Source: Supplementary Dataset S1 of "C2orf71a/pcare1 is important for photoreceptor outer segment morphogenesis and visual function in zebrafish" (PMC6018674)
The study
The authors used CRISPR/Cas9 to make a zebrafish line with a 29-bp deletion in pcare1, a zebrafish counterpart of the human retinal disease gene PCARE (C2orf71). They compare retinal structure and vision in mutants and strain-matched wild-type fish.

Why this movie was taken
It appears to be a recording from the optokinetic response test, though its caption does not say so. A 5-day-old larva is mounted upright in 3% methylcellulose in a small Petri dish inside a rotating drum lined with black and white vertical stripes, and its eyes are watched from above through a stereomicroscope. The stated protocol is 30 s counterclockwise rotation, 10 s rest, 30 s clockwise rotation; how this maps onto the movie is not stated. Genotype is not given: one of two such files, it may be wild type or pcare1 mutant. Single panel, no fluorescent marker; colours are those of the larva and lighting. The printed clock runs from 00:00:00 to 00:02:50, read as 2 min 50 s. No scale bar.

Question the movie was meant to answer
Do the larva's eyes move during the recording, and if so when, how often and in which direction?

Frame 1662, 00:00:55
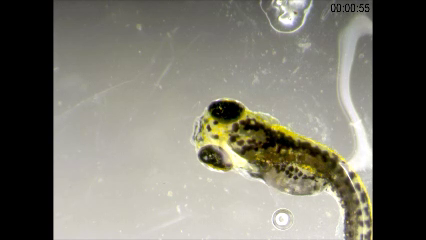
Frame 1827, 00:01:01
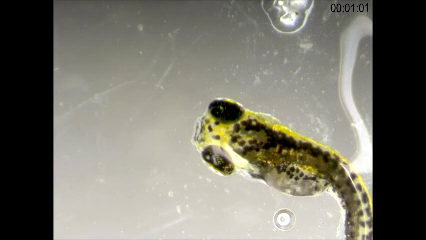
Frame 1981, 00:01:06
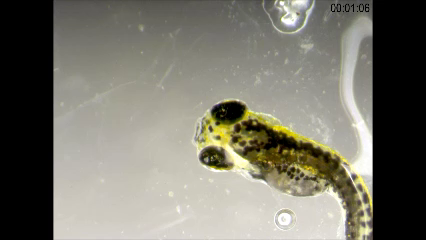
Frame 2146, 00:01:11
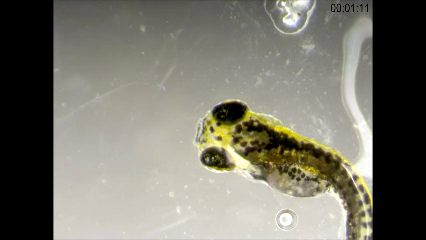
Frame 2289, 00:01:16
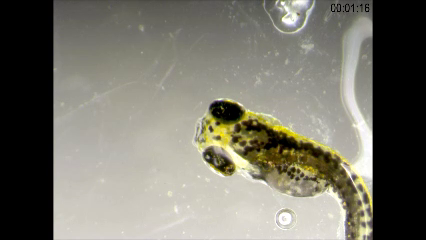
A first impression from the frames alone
Resets keep their timing when tracking slows, so they look partly timed rather than triggered at a fixed eye angle. The larva resets about every 5.3 s in the first clockwise bout, with slow turns near 5 degrees per second. In the second it resets about every 5.5 s, although the turns have slowed to roughly 2-3.5 degrees per second and cover about 15 instead of 20-25 degrees. Counterclockwise resets even come slightly closer together (about 8 s, then about 6.7 s) while the slow turns get slower. A fixed eccentricity trigger predicts longer intervals as tracking slows, so this weakens the reading in the earlier notes. Inference: brainstem burst neurons may be released by time since the last reset, or by a threshold that falls with adaptation or fatigue. There are few intervals and only one larva.

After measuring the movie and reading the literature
Slower drum, same eye-reset pace, one direction
In one fish larva watching clockwise stripes, a drum that turned about 1.6 times more slowly made the eyes follow more slowly and flick back from a smaller angle, but still about every 5.4 seconds (5 intervals against 4); whether a timer sets this pace is untested.

A larva watching a turning drum follows the stripes slowly, then flicks its eyes back. The first reader saw flicks keep their pace as following slowed and suggested a timer or a tired threshold. The clockwise half of the observation holds; the mechanism is untested.

The adverse results come first. The test that would separate a timer from a threshold that scales with speed needs several drum speeds in random order and several fish, and cannot be run here. Counterclockwise flicks are too few (2 and 3 intervals) and their speed hardly changed. In the first counterclockwise bout, the drum turned for more than 10 s without another flick, while the eye rested just short of its former turning point. A simple timer does not predict that. Within clockwise bouts, slower lower-eye turns also went with longer intervals (r=-0.70, n=9).

What is seen is a clear contrast between two clockwise bouts. Intervals were 5.25±0.35 s (n=4) and 5.46±0.42 s (n=5), while upper-eye speed fell from 4.66 to 2.99 deg/s and lower-eye speed from 3.80 to 1.72. All five later flicks began from smaller angles than all four earlier ones, in both eyes. Waiting for the earlier angle would have given about 6.8-8.0 s. Head rotation and angle noise were at most about 0.4 deg. Small changes in inter-eye distance allow slight roll, but not a 40-50% drop (inference).

The main correction is the cause of the slowing. The scene jolts every 7.5 s in the first two bouts and about every 12 s in the last two, and flicker falls from 0.67 to 0.42 Hz. Read as one jolt per turn, the drum slowed from about 48 to 30 deg/s. Upper-eye clockwise speed fell in the same proportion, so fatigue is not needed for that eye. The lower eye slowed more, unexplained. Slow bouts always come later, so order and speed stay confounded.

A single fixed trigger angle therefore fails for this larva's clockwise flicks. A time-dependent drive and a speed-scaled angle remain nearly equal.

The source paper plots only eye-movement counts, and the passages and supplement searched give no second drum speed or interval. The nearest paper opened shows ramp-to-threshold timing of spontaneous saccades in larval zebrafish. What could be new is the same rule under drum motion. S2 has no train of flicks, so repetition is 0 testable of 1 movie.

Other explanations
1. Trigger angle that scales with slow-phase or drum speed: about 35%. Upper-eye pre-reset angle fell by 0.61, speed by 0.64, so it fits the clockwise contrast as well as a timer. Against: within bouts pre-reset angle does not follow speed (r=-0.47 and 0.00, n=9). Cannot be separated with two speeds.
2. Adaptation or fatigue lowering the trigger with time: about 10%. Bout order and drum speed are confounded (slow bouts are always later), so it cannot be excluded.
3. Fixed angle plus roll or tracking artefact: about 10%. Inter-eye distance fell 1.7% and upper-eye area rose 1.5% between clockwise bouts, so small roll is possible; lower-eye visible area rose 15% and its template fits better late. A 40-50% angle drop in both eyes is much larger, and it holds by two methods in the upper eye.
4. Drum jolt, stripe passage or fixed drum displacement: about 5%. Flickers per clockwise interval fell from 3.2-3.7 to 2.1-2.5, and reset phases are scattered; few events.

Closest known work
Nearest: PMC8260785 (opened, passages). Same: larval zebrafish, saccade timing set by hindbrain activity ramping to threshold. Differs: spontaneous saccades in the dark, no drum. Left as possibly new: the same kind of timing under a moving drum, with reset angle rather than interval changing with drum speed.
PMC5608914 (opened, passages): self-oscillating hindbrain saccade pacemaker, entrained by flashes; 20 s period under 10 s stimulation; not optokinetic resets.
PMC6910917 (opened, passages): slow-phase velocity falls during sustained stimulation in 5-day larvae, and quick-phase frequency is measured; no trigger-angle test in passages read.
PMC7618497 (opened, passages): optokinetic fast phases recentre the eye; no interval-versus-angle test in passages read.
PMC8209155 and PMC6936144 (opened, passages): hindbrain saccade and slow-phase coding; trigger rule not tested in passages read.
PMC10446059 (opened, passages): saccades per minute at one drum speed, 100 deg/s.
Leads from memory, not found or opened: a turtle optokinetic beat-interval generator and stochastic models of human optokinetic nystagmus. They may already hold the general point.

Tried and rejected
Lower-eye thresholding failed during resets (pale reflection), so registration was used for that eye. Registration under-reads the upper eye (slope 1.57), so ellipse angles are reported and registration serves as a check. A first fixed-angle prediction (4.5 s upper, 5.7 s lower) left out about 1-2 s trimmed from the ends of each slow phase and seemed to fit a fixed angle; the extrapolation in a check replaced it. Head rotation as cause: rejected. Stripe phase looked concentrated in the first counterclockwise bout (R=0.80) but with 3 events only. A further jump at 151.8 s is part of a slow phase, not a reset. S2 flicker gave no matching peak. Tests needed but impossible here: drum speeds in random order, several larvae, logged drum motion, known genotype.

